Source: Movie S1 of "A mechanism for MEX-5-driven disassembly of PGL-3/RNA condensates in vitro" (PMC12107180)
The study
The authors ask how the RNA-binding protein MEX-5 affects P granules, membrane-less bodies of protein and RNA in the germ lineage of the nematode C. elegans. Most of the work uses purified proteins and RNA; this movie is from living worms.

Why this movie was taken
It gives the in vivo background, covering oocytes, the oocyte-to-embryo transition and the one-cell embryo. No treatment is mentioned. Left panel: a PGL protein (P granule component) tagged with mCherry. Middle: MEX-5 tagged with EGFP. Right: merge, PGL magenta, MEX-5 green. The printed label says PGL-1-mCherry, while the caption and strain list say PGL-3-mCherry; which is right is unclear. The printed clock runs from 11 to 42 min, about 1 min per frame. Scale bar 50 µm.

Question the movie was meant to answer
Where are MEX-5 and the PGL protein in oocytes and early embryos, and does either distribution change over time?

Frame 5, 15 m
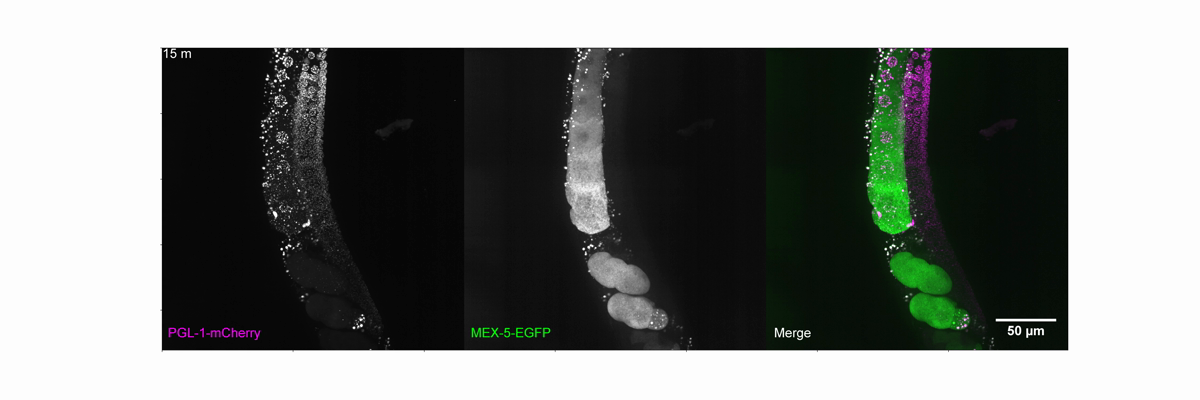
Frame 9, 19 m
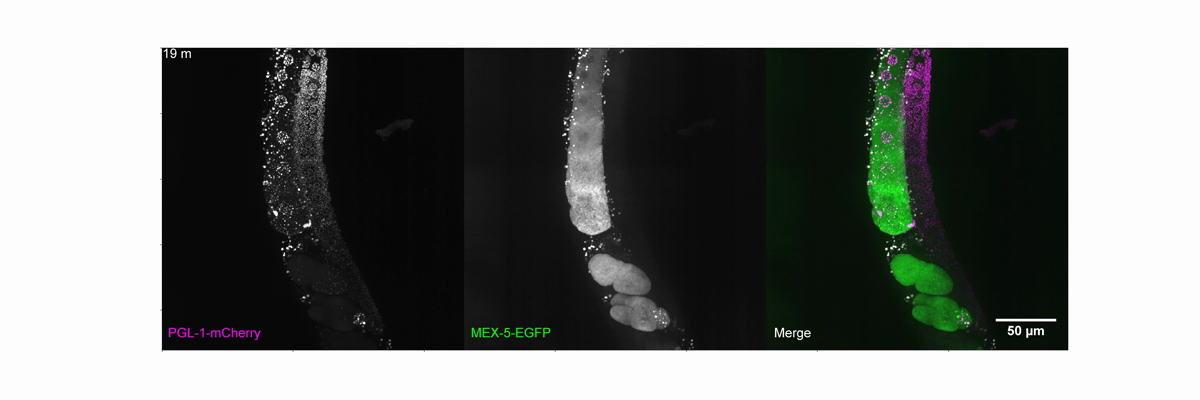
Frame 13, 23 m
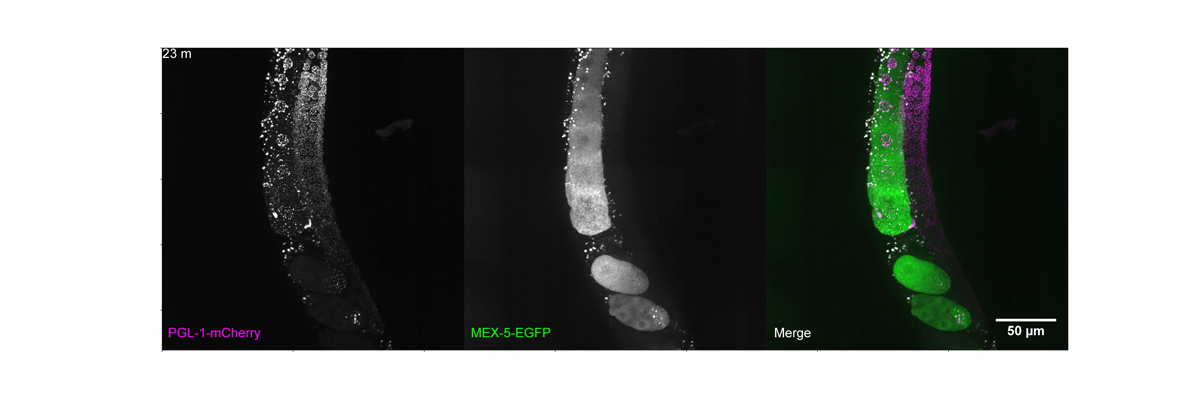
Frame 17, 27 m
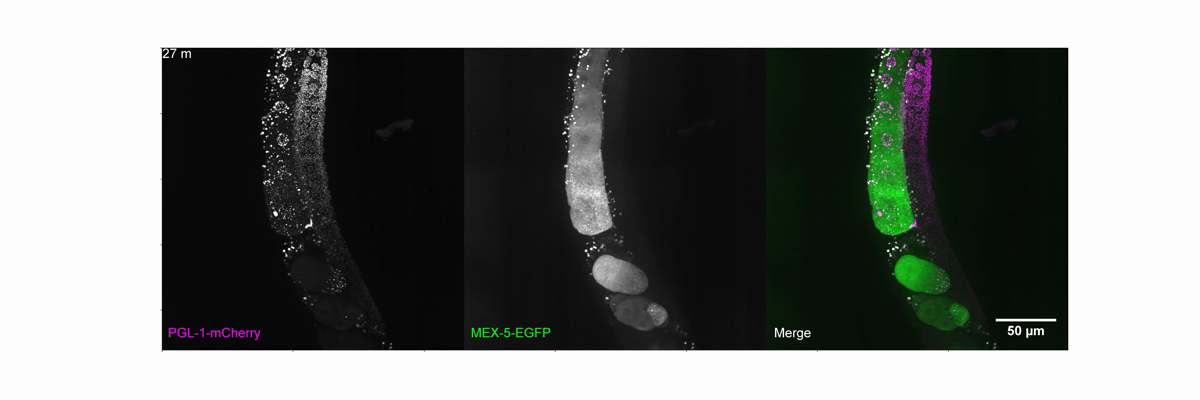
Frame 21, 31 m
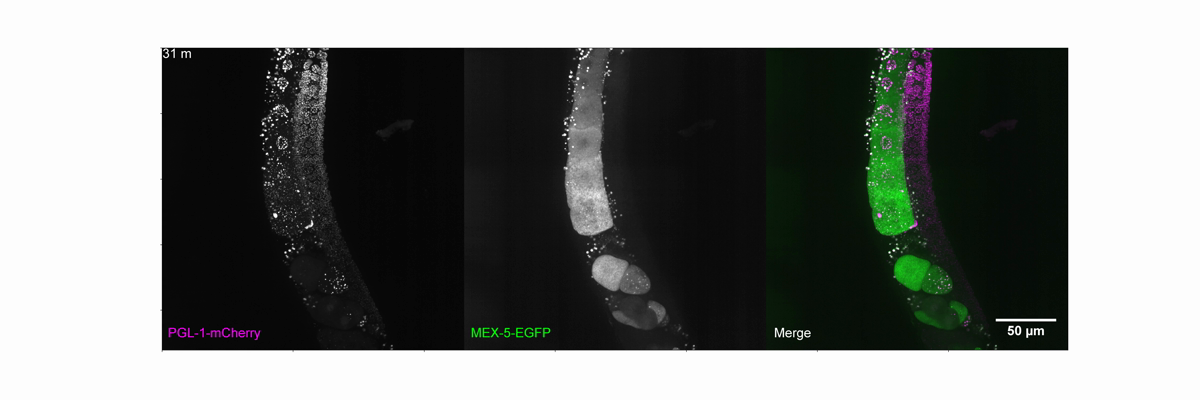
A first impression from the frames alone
MEX-5 joins and leaves P granules, without a simple link to mitosis. In the older germline cell, MEX-5 puncta coincide strongly with PGL at 13-17 min, mostly separate at 20-26 before its probable division, and overlap again in the daughter's ring at 40-42. In the zygote, by contrast, MEX-5 puncta appear on or beside PGL granules at 26-27, just before cleavage. Overlap therefore does not rise or fall uniformly before division. It may follow the blastomere's identity, the RNA available in the granule, or the state of a second granule type. The background frames MEX-5 as opposing P granules, so reversible recruitment would need explaining. Earlier work has reported some association of MEX-5 with P granules, so the new part is the switching.

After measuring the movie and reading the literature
MEX-5 spots and P granules briefly stop overlapping
In one germ cell of one living worm embryo, spots of the protein MEX-5 that had overlapped germ granules stopped overlapping them a few minutes before the cell divided, with weaker signs of overlap returning in its daughter, but following the spots did not show whether MEX-5 left the granules or other granules came into view.

The tests that would prove MEX-5 leaves P granules either failed or could not be run. Following spots from minute to minute gave more lost tracks than switches: around frames 8-11, three MEX-5 spots lost PGL, three gained it, and six double-labelled ones could not be followed. There is no z-stack, no cell-cycle marker and no second-granule marker. What follows is a change of overlap in one cell, not a demonstrated release.

That change is real in the pixels. In the posterior cell of the older embryo, taken as P2 from its place and later unequal division, 32 of 34 PGL peaks carried MEX-5 in frames 1-5, 18 of 28 in frames 6-10, and 5 of 15 in frames 11-14. MEX-5 peaks with PGL went from 27/40 to 19/43 to 4/38. Correlation fell from 0.66 to about zero, for every mask tried. Granules of the gut seen in both channels stayed correlated at 0.95 or more at frames 11 and 13, and small shifts did not restore overlap at frames 11-13. Separation is still incomplete: a third of the PGL peaks kept MEX-5.

The return is weaker. In the small PGL-rich daughter, frames 27-29 are no better than rotated controls; frames 30-32 reach 0.50-0.61 and only just exceed them. In the younger embryo overlap was 0.58-0.82 in all 17 frames from just before cleavage through P1. So in these two embryos overlap did not follow division in one common way; two embryos cannot establish a rule of cell identity.

During the loss, in-plane PGL dropped by more than half and drew into a central column, while MEX-5 peaks kept their number. I favour two granule classes that touch at some stages and are rearranged before P2 divides (about 45%), closely followed by exchange of granules through the focal plane (35%); true exit is about 12% and artefact 8%. The mechanism is untested.

The source paper does not describe this in embryos, but Fig. S4 reports MEX-5 drops entering and exiting PGL-3 condensates in vitro, and Fig. 3 shows enrichment. In embryos, PMC9686995 finds P-body proteins and POS-1 beside PGL granules in P1 and mixed with them in P4. What remains new is a single case: MEX-5 overlap lost before a P2-like division. Two-colour stacks from P1 to P4, with CGH-1 and histone markers, would decide it.

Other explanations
1) Granules moving out of the plane and others moving in (about 35%). For: in-plane PGL falls about 55%; most double-positive spots at frames 8-10 end as unlinked rather than as linked losses (6 v 3 for MEX-5, 6 v 2 for PGL); neighbours divide and the outline shifts then; no z-stack. Against: MEX-5 peak number is stable; MEX-5-poor PGL peaks (10/15 at 11-14) cannot be made by depth alone from coincident granules.
2) MEX-5 truly exits P granules (about 12%). For: 3 linked MEX-5 spots and 2 linked PGL spots change from double to single; in vitro, nested MEX-5 drops enter, fuse in and exit PGL-3/RNA condensates over hours (Fig. S4). Against: linked gains are as frequent (3 and 2), and the in vitro exit is with tagged protein at 3 uM.
3) Artefact of shift, bleaching, saturation, compression, mask or chance (about 8%). Against: gut controls, rotations, 27 masks; at most 5 saturated pixels per frame in the cell. Remaining: 1-2 px puncta.
4) Mitotic structures: bright MEX-5 spots or a ring beside PGL at frames 13-15 may be a centrosome; this could explain some MEX-5-only signal then, not frames 11-12.

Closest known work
Nearest in vivo: PMC9686995 (opened). Same: second condensate class beside PGL granules in P blastomeres, overlap changing with stage (edge in P1, mixed in P4). Different: markers are MEG-1, POS-1, CGH-1, EDC-3; MEX-5 not in the passages found; no loss of overlap within P2 described there.
Nearest in vitro: PMC12107180 itself (opened), MEX-5 drops entering and exiting PGL-3 condensates.
PMC5262379 (opened): MEX-5 opposes MEG-3 granules in the zygote. PMC4296509 (opened): P granule phase control by MBK-2 and PP2A. PMC11670235 and PMC8238508: opened, nothing matching in searched passages.
Left as new: MEX-5 overlap with PGL lost in one P2-like cell before division while kept through P0/P1.
From memory, untested: Schubert 2000 on MEX-5 at P granules and centrosomes; Gallo 2008 on P-bodies; Hird 1996 on P granule movement in P2/P3.

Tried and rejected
Channel offset, small lag, mask choice, bleaching and saturation as causes of the loss at frames 11-13. Tracking for granule-level release: inconclusive, more unlinked than linked losses. Daughter frames 18-24: too few MEX-5 peaks to call separation; 27-29: no better than rotations. Somatic-neighbour MEX-5 count: dropped, detector fires on background. My first report said the return was moderate and the loss took about two minutes; both are corrected here (return weak, decline from about frame 6 to 11). Other movie: wrong tissue, one channel.

